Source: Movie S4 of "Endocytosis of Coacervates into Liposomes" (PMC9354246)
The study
The authors mix complex coacervates (liquid droplets formed by phase separation of oppositely charged molecules) with liposomes, as a cell-free model of condensates meeting membranes, and vary the charge of each to test how the strength of attraction affects their arrangement. No living cells are filmed.

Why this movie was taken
It follows over time one combination, spermine/polyU coacervates with positively charged POPC/cholesterol liposomes containing 20 wt % DOTAP. A dispersion of small, polydisperse droplets (0.5-10 µm) was added to liposomes (5-50 µm) in a microchannel and viewed by confocal fluorescence microscopy. The membrane carries fluorescently labelled DOPE lipid; green is taken to be this membrane label and red the coacervates (colours inferred, not stated in the text available). Single panel. The printed clock runs from 00:00 to 20:20, read as min:s; 245 frames, so about 5 s apart. Scale bar 10 µm.

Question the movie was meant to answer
What happens to the droplets and the liposome membrane when they come into contact, and how fast?

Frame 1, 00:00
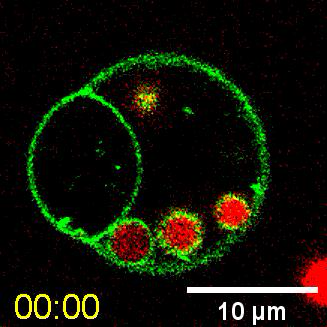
This is a cell-free model of a condensate meeting a membrane. Spermine, a small polycation, and polyU, an RNA polyanion, condense into liquid coacervate droplets, while POPC and cholesterol form a fluid bilayer made cationic by DOTAP. Exposed polyU phosphates should attract DOTAP. If adhesion repays the cost of bending and tensing the bilayer, and spare membrane area is available, the membrane can spread over a droplet and wrap it without any protein coat. The movie asks how far this goes, and how fast.

Wrapping appears well advanced at clock zero. Three droplets, about 3 µm across, lie within the outline of a roughly 17 µm liposome, each rimmed by labelled lipid, as expected if they carried membrane in with them. A fourth, hazier object with mixed droplet and lipid signal is probably a coated droplet cut near its cap. One slice cannot show whether necks still join these coats to the liposome membrane, and lipid adsorbed onto droplets could also make rims. A droplet outside has no visible coat. A second, droplet-free compartment shares a curved membrane boundary with the large one, and bright lipid patches suggest folded or stored membrane. The dimmest enclosed droplet may hold less labelled material.

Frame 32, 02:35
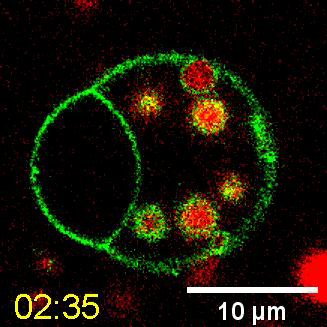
The liposome engulfs a droplet within the first 15 s, the clearest entry so far. A coacervate about 3.5 µm across, absent from the slice at 00:00, straddles the outer membrane at 00:05 with lipid only on its inward face. At 00:10 it lies mostly inside, its outer face still bare; by 00:15 it is rimmed all round and clear of a continuous wall that carries a bright lipid patch. Cationic membrane spreading over polyU-rich liquid and closing behind it would give this sequence, so closure takes about 10 s. Earlier contact out of the slice would be missed, and no neck is resolved. The coat needs roughly 45 µm² of bilayer, about 5% of the compartment's surface, yet the outline hardly changes, so it probably came from spare membrane.

Another droplet, about 3 µm across, appears level with the upper wall at 01:55, is rimmed inside by 02:10 and lies against the wall again from 02:25, so its direction is uncertain. The droplet nearest the side wall shrinks, regrows against the wall at 01:30 to 01:35 and shrinks again, which fits vertical motion better than dissolution. A small lipid-rimmed pocket forms at the lower wall, beside coacervate outside.

Neighbouring droplets stay separate although their liquid cores should be able to fuse, so their coats probably act as barriers. The second compartment stays droplet-free.

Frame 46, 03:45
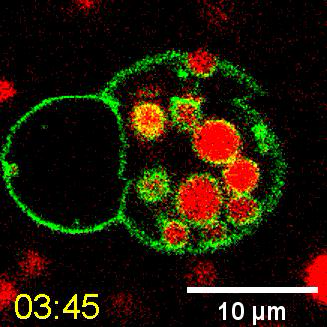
The liposome probably rolls or sinks within one 5 s frame, bringing more of its droplets into view. Until 03:40 it changes little; at 03:45 nine or so coated droplets crowd the larger compartment and its coacervate signal rises by about two-thirds, while coacervates outside keep theirs. Enclosed droplets are suddenly cut nearer their equators, so the extra ones need not have just entered. The second compartment rounds up and its section grows by about 13%, while the shared membrane shortens from about 11 to 9 µm, so a real shape change may accompany the turn. Offsets in the outer and shared membranes suggest that the liposome moved during the scan; they do not prove rupture.

Beforehand, dim droplets sat in or across the lower wall, possibly partly wrapped. The droplet spanning the upper membrane from 03:20 is not a new arrival: it lay inside with a lipid rim from 02:45, slid along the wall, protruded most at 03:25 and drew back at 03:30. It may bulge the membrane outward under a masked coat, or reopen a neck; reversible engulfment through a persisting neck is known in other vesicles (PMC11187966). The crowded droplets remain separate, consistent with coats blocking fusion. The second compartment's wall now holds a small pocket with coacervate signal.

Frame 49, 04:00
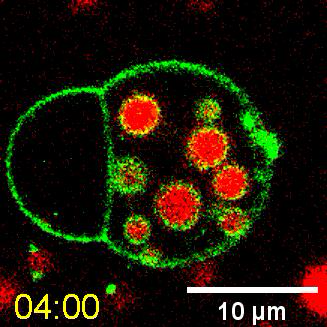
The liposome settles after its abrupt change without a lasting loss of section: the larger compartment measures about 155 µm², close to its size just before, which argues against a large leak. Both membrane offsets vanish at once, so motion during the scan probably made them; they should not be read as tears. The shared membrane lengthens from about 9 to 11 µm and straightens, suggesting little pressure difference between compartments.

The droplet spanning the upper membrane is gone by 03:50, leaving the membrane continuous. It had already been coated and inside before it reached the wall, so its disappearance is better explained by release into the lumen or loss from the turned slice than by a completed entry.

A lipid-rich patch on the outer wall grows brighter, perhaps gathering spare membrane. Lipid particles now also appear outside, some touching a coacervate, but their origin is unclear. Enclosed droplets still touch without fusing.

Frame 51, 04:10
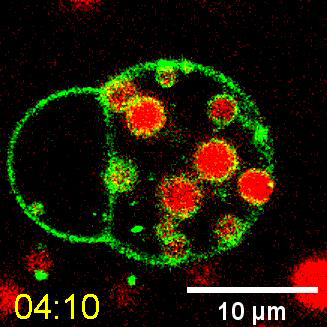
A coated droplet engages the outer membrane from inside, showing that traffic at this interface need not be inward. By 04:05 a droplet about 2.7 µm across has moved from the lumen to the wall, and at 04:10 it sits in line with the membrane, with little lipid visible on its outer face beyond one bright spot. Its core might be exposed there, plugging a gap, or its strong signal might mask a thin bilayer. The earlier droplet at the upper wall behaved alike, since it too was coated and inside before it spanned the membrane.

Another droplet now straddles the shared membrane, probably by adhesion. Small coated droplets appear at the upper wall, at the compartment junction and in the second compartment, but no crossing was seen and they may have drifted into the slice.

The bright lipid patch shrinks by 04:05, so spare membrane may have spread out or left the plane. The liposome's outline barely changes, arguing against large volume loss in these 10 s.

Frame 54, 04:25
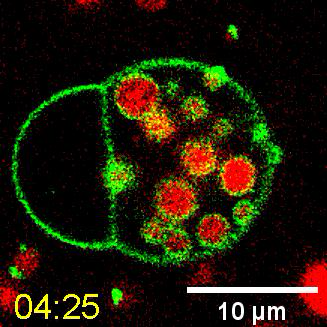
The coated droplets bind the liposome membrane reversibly. The one level with the outer wall stays there until 04:15, but by 04:20 it is back in the lumen with a lipid rim all round and a continuous membrane behind it. This corrects my suggestion that it might be plugging a gap with an exposed core; a masked bilayer and transient adhesion now fit better. A small droplet under the upper wall probably also lets go, while another now sits there beneath a bright lipid patch.

In the second compartment, the small coated droplet slides about 3 µm along the wall by 04:20, as expected for something attached to a fluid bilayer, then leaves view. The droplet on the shared membrane holds its place, so attachment strengths differ.

Hazy, lipid-rich droplets appear mid-lumen without crossing the wall, and touching droplets change size in opposite directions. Vertical movement through the slice probably explains both better than uptake or exchange of contents. No fusion is visible, and the liposome's outline is nearly steady.

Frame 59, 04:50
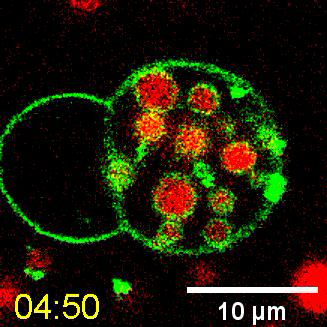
The two compartments abruptly pull into rounder shapes and share less membrane, repeating the jump at 03:45. The shared membrane stays about 12 µm long until 04:45, then is only about 9 µm long at 04:50, as the second compartment bulges outward and the junctions pinch in. Higher outer-membrane tension, or weaker adhesion if two bilayers meet here, would favour this. Wrapping could raise that tension, but no entry is visible now, and tilting could exaggerate the change. The earlier shortening reversed, so this contact is probably adjustable rather than steadily peeling apart.

The droplet on the shared membrane stays attached through the jump. Lipid clumps appear mid-lumen, and a bright patch about 2 µm across appears at the outer wall. Membrane released by the shrinking contact might feed the wall patch, but some lumenal clumps precede the jump, so drift into the slice is also plausible. Small lipid particles also show in the second compartment. The enclosed droplets still touch without visible fusion.

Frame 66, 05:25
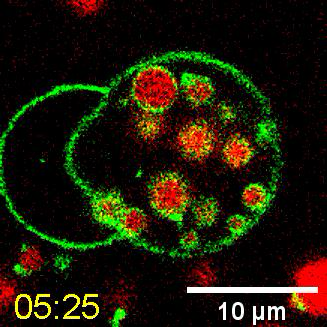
The droplet-filled compartment bulges its shared membrane into the second compartment. The contact first lengthens again from about 9 to 12 µm by 05:10, still nearly straight, supporting an adjustable contact. A hazy bulge appears at 05:15, sharpens by 05:20 and is a smooth dome 3-4 µm deep by 05:25. The two junctions draw about 1 µm closer while the boundary gains only 1-2 µm in contour, so buckling of a nearly fixed length of membrane explains much of the shape; higher pressure on the droplet side could drive it.

The larger compartment's section gains roughly 20 µm², but its neighbour loses only about 4 µm². Fluid displaced within this plane cannot account for that, so the liposome probably also tilts, as the initial haze suggests.

No droplet sits in the dome, so direct pushing by a droplet is unlikely. The droplet attached to the shared membrane slides toward the lower junction by 05:20 without detaching, as a fluid bilayer allows.

The bright wall patch persists until 05:20 and disappears after the bulge forms, making it doubtful as the initial membrane source. Lipid signal floods one central droplet at 05:20 only, probably from a passing aggregate. Enclosed droplets still do not visibly fuse.

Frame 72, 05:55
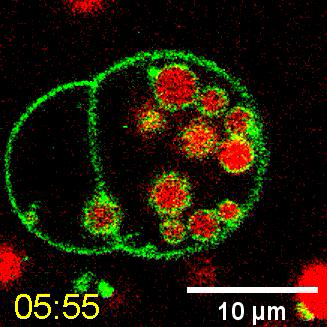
The boundary between the two compartments relaxes from a deep dome to a nearly straight wall, so whatever drove the bulge was short-lived. It is shallower by 05:35 and almost flat by 05:40, then holds. The junctions move apart again while the boundary's contour falls only slightly, from about 13.5 to 13 µm, so little membrane had to be shed. Flattening could mean that pressures evened out, or that the liposome tilted back; its whole section shrinks again and it becomes 1-1.5 µm narrower, which favours at least some tilt. No pore is visible.

The droplet on the shared membrane rides along without detaching, and by 05:55 the wall runs into its lipid rim above and below. This suggests adhesion with partial wrapping.

A small coated droplet appears at the second compartment's outer wall at 05:40 and is lost within 10 s, so passage through the slice fits better than uptake. A brightening droplet near the opposite wall probably also moved vertically. Crowded droplets still do not visibly fuse.

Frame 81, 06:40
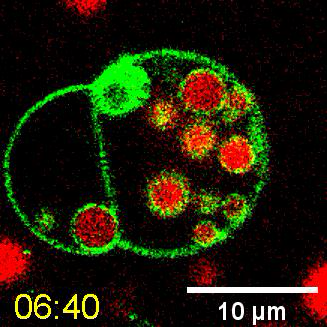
A lipid-rich body gathers where the two compartments and their shared membrane meet. It is about 2 µm across at 06:10, close to 3 µm by 06:30 and over 4 µm at 06:40, when it shows a dim, off-centre core with little coacervate signal. This looks more like a multilamellar vesicle or folded membrane than a coated droplet. It could be collecting spare membrane, but the liposome's outline hardly changes, so a body moving into the slice is at least as likely.

The droplet on the shared membrane now sits mostly on the second compartment's side, in the lower corner, with a nearly complete lipid rim. Its section grows from about 2.8 to 3.4 µm and its rim sharpens, probably as its equator enters focus. Adhesion to both membranes, or deeper wrapping by the shared one, could hold it there, but no neck or completed transfer is resolved.

The shared membrane stays nearly straight, so the pressure balance persists, and enclosed droplets still do not visibly fuse.

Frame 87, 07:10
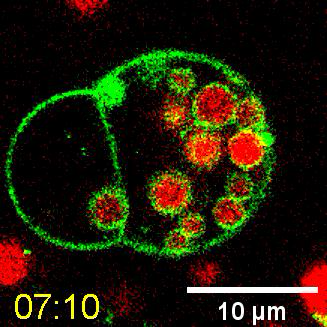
The lipid-rich body at the compartment junction shrinks while lipid appears along the neighbouring upper membrane, as if stored membrane were loosening or redistributing. Its section falls from over 4 µm to about 2 µm by 07:00, then holds. At 06:55 a lipid-rimmed profile about 3 µm across, with little coacervate signal, lies beside it, supporting a cluster of empty vesicles or folded membrane. The liposome's outline barely grows, so the lipid may simply be moving out of the slice rather than feeding the outer membrane.

The droplet on the shared membrane releases the outer wall: after 07:00 it moves inward, leaving a gap of about 1 µm by 07:10, yet keeps hold of the shared membrane. Stable adhesion to both now looks unlikely. Its smaller, hazier section suggests that it also moved vertically. A second coated droplet docks opposite it at 06:50, then leaves along the lower wall by 07:10, again showing reversible binding.

A small coated droplet emerges beneath the upper wall at 07:00, but no crossing is seen. Touching droplets still do not visibly fuse.

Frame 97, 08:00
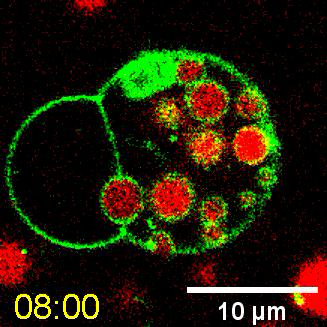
The droplet on the shared membrane shifts from the second compartment's side into the boundary itself, still attached. After enlarging near the lower corner by 07:20, it moves along the membrane. By 08:00 it is centred in the boundary, with membrane meeting its lipid rim above and below. It may be lodged between two adhering bilayers, or be a coated droplet partly wrapped by one. Its return toward the droplet-filled side weakens my suggestion of steadily deepening wrapping from the other side.

The lipid-rich body is not fixed to the junction: it swells to about 4 µm at 07:20, shows a dim core at 07:25, fades by 07:50, then fills a two-lobed, 4-5 µm profile along the upper wall at 08:00, leaving the junction clean. With the liposome's outline nearly steady, a mobile multilamellar cluster crossing the slice fits better than membrane feeding in and out of the wall.

A small coated droplet in the second compartment appears only briefly, and one sits level with the lower wall at 08:00, direction unknown. No fusion is visible.

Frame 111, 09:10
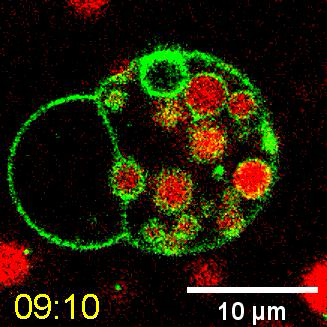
The lipid-rich body now shows what it probably is: a thick-walled vesicle, not just folded membrane. A section through it shows a dark lumen from 08:05 to 08:15, fills with lipid signal at 08:20, then opens again from 08:30 into a rim about 3.5 µm across by 09:10. The weak coacervate signal inside and the rim, far brighter than the liposome wall, suggest stacked bilayers around a mostly watery core. A lipid clump beside it comes and goes; the liposome's steady outline gives no sign that it fed the wall.

A coacervate works at the outside of the upper wall near the compartment junction. Its cap shows outside at 08:15, 08:40 and 09:00; at 09:05 a droplet about 2 µm across spans the wall with lipid on its inward face, but by 09:10 only a cap outside remains. This looks like partial wrapping that slips back, although a droplet moving through the slice could look the same.

The droplet on the shared membrane slides about 1.5 µm farther from the lower junction and now bulges mainly into the droplet-filled side, still gripped at both ends. This again argues against progressive transfer into the second compartment. The brightest droplet moves about 2.5 µm along the outer wall, leaving its neighbouring lipid patch behind, so the two are not firmly joined. Enclosed droplets remain unfused.

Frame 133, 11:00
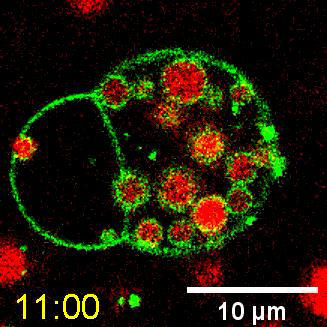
One droplet crosses the upper wall stepwise while the rest keep rearranging inside a nearly steady liposome. The coacervate seen as an outside cap at 09:10 spans the wall from 09:15 to 09:25 with lipid on its inward face, and at 09:30 a rimmed droplet about 2 µm across lies just inside a continuous wall. This fits engulfment over about 20 s, after the spanning at 09:05 had slipped back. No neck is resolved, and by 09:50 the droplet has left view with faint coacervate signal again outside the wall, so reopening or vertical drift remains possible.

In the second compartment, small droplets lie inside with lipid rims at 09:25 and 09:50, and sit brightly at the outer wall at 09:55 and 10:10. A droplet just under 2 µm across in that wall at 11:00 was already mostly inside at 10:50, so it is better read as an enclosed droplet binding the wall than as a new entry.

The thick-walled vesicle's section shrinks to a patch by 09:45 and disappears by 10:25. The outline does not grow, so it probably left the slice rather than merging with the wall. The largest droplet shifts nearly 2 µm toward the vacated space.

The brightest droplet leaves the side wall and travels about 4 µm to the lower region, confirming reversible binding, while the one on the shared membrane stays attached. Crowded droplets still do not visibly fuse.

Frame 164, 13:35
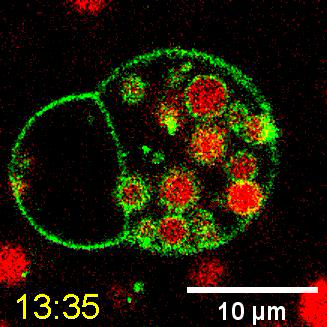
The enclosed droplets keep binding and releasing the membrane while the liposome's outline stays nearly steady, suggesting that wrapping has slowed or stalled. In the second compartment, a small bright coacervate slides about 4 µm along the outer wall between 11:00 and 11:20, as expected for a droplet bound to a fluid bilayer. At 11:40 two are at that wall together, so at least two have reached this compartment. At 12:45 one lies lower down with lipid all round, showing that they can be coated, and two hazy profiles remain at 13:35.

Beside the upper junction, a droplet rimmed inside at 11:05 meets the wall from 11:20, straddles it at 11:50, lies inside again at 12:05, straddles at 12:10 and is back in the lumen by 12:15. This is reversible adhesion, or repeated opening and closing of a wrapped droplet, rather than a new entry. The droplet on the shared membrane holds its place throughout.

A lipid ring with a dark lumen appears beside the shared membrane at 13:10 only, probably a small empty vesicle drifting through. The largest droplet moves about 2 µm inward, yet crowded droplets still do not visibly fuse. The coacervate just outside the lower wall remains unengulfed.

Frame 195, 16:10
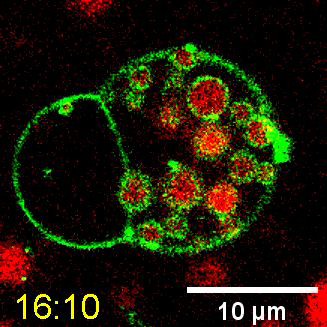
The coated droplets keep moving and binding inside a liposome whose outline stays steady, so any net wrapping is probably slow by now. The brightest droplet fades at 13:50, is absent at 14:00 and is back near the same place by 14:10, strong support for vertical motion through the slice rather than dissolution.

At the second compartment's lower wall, a compact coacervate about 2 µm across is bright at 14:40, hazy and inside at 14:45, straddles the wall with little lipid around it at 14:50 and is inside again at 14:55. It was therefore inside before it straddled, which fits an enclosed droplet binding the wall better than uptake. Lipid-rich profiles at the lower wall at 15:30 and inside the opposite wall at 15:45 may be the same droplet. At the upper wall of the larger compartment, a droplet already inside at 14:00 reaches the membrane at 14:25 and a similar one is inside at 15:20, again fitting reversible adhesion.

One droplet stays docked at the side-wall lipid patch. A lipid clump enlarges that patch along and beyond the wall to more than 3 µm around 15:00, is gone by 15:45 and returns at 16:05 to 16:10, so it probably brushes the wall from outside rather than building up there. Touching droplets still do not visibly fuse.

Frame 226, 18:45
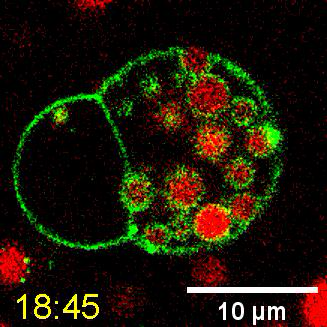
Net wrapping appears to have stopped or balanced out: the outline and nearly straight internal boundary hold steady, and the number of droplet profiles in the slice has levelled off since about 11 min while coated droplets keep shuffling. The liposome may have run short of membrane it can spare. Coacervates just outside remain unengulfed, though they may be stuck to the channel or simply not touching the membrane.

In the second compartment, small coacervates slide along or sit level with the wall and then reappear inside as lipid-rich profiles. Two are present together at 17:40 and 17:45, one bright at the wall and one rimmed lower down, and again at 18:00 at opposite walls, so at least two coated droplets share this compartment.

At the larger compartment's upper wall, a droplet about 2 µm across spans the membrane at 18:45 with little lipid on its outer face. Earlier look-alikes proved reversible, so entry cannot be inferred.

The side-wall lipid patch is compact again, about 1.5 µm, by 16:15, within 5 s of its largest extent, so a clump left it rather than slowly dispersing; its droplet stays docked. Hazy lipid fills the space under the nearby wall at 18:00 to 18:10 and then clears, probably another aggregate drifting through. Touching droplets still do not visibly fuse.

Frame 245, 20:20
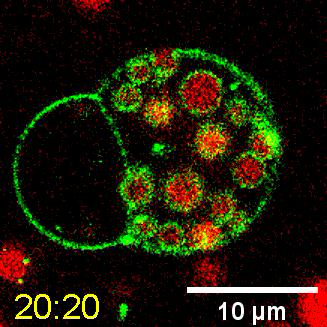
The liposome ends as a crowded container of separately coated droplets: about sixteen profiles share the larger compartment's slice, against four at clock zero, though the number has been level since about 11 min. Uptake early in the movie is therefore plausible, while turning of the liposome and settling into the slice also added to the count.

The second compartment shows two small droplets at opposite walls at 19:15, and three at 20:05: a lipid-rimmed one beside a strongly labelled one at the upper wall, and another below. At least three small droplets have therefore reached it. Only faint traces remain at 20:20, so they probably left the slice; whether the strongly labelled one was entering is unresolved.

At the larger compartment's upper wall, the spanning droplet is gone by 19:00 and a smaller rimmed one lies inside. Another straddles the wall at 20:20, again fitting reversible adhesion. The brightest droplet turns hazy and lipid-rich only at 20:20, as if cut near its cap.

The outline stays steady, nearby outside coacervates remain unengulfed and touching droplets unfused, consistent with wrapping limited by spare membrane and fusion blocked by coats.

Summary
Spermine and polyU condense into liquid droplets, and exposed polyU phosphates probably attract the DOTAP-rich bilayer. Where adhesion outweighs bending and tension, the membrane can wrap a droplet and carry it inward in a lipid coat. Three enclosed droplets already had lipid rims at 00:00. A fourth then entered: it straddled the outer membrane at 00:05 with lipid only on its inward face, lay mostly inside at 00:10 and was rimmed all round by 00:15. Profiles in the slice rose until about 11 min and then levelled off, reaching about sixteen in the larger compartment at 20:20. Part of the rise came at 03:45, when the liposome probably rolled or sank and brought more droplets into view.

The coated droplets also bound the liposome membrane reversibly, docking, spanning the wall and withdrawing within seconds to minutes, while one stayed on the shared membrane for most of the movie. The two compartments changed shape at 03:45 and 04:50, and their boundary domed at 05:25 and flattened by 05:40. A thick-walled, lipid-rich vesicle came and went between about 06:10 and 10:25. Afterwards the outline held nearly steady, consistent with wrapping limited by spare membrane. Touching droplets never visibly fused.

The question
Largely answered. Droplets end up inside the liposome as separate, lipid-rimmed bodies, and the liposome stays intact. The 00:05 to 00:15 entry shows the membrane following the droplet's inward face and then closing over it in about 10 s. A slower candidate at the upper wall slipped back at 09:10, then spanned the wall and was rimmed inside by 09:30, about 20 s. Engulfment that depends on spare membrane area, taking seconds to hours, is reported for related systems (PMC11187966). Three limits remain: no neck or scission was resolved, contact may begin outside the slice, and many other wall-spanning droplets (03:20, 04:10, 11:00, 14:50) had been inside beforehand, so spanning alone does not give direction. In the companion Movie S3, coacervates outside a liposome dissolve while lipid-rimmed ones inside persist, supporting coats that shield their contents.

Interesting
1. The second compartment receives only a few small coated droplets, up to three at once (20:05), while its neighbour fills. It may have less spare membrane, higher tension or less exposure to droplets. The difference is clear in this slice; the cause is a guess. Z-stacks, fluctuation analysis and osmotic deflation would test it.

2. Coated droplets repeatedly span the wall with little lipid on their outer face, then reappear rimmed inside. They might bulge the membrane under a masked coat, or remain joined by a neck that reopens; reversible engulfment needs such a connection (PMC11187966). My confidence is low. FRAP of the coats, or a dye added outside, would tell open from sealed droplets. Enclosed droplets also differ in coacervate signal, the brightest matching those outside, and depth alone could explain that.

3. The compartments' contact shortens, lengthens and domes within seconds. Transient pores or changing tension could drive this, but the larger compartment kept its section after 03:45, and during the dome it gained far more section than its neighbour lost, so rolling or tilting contributes. Fast volumetric imaging with a tension probe and an encapsulated dye would separate these.

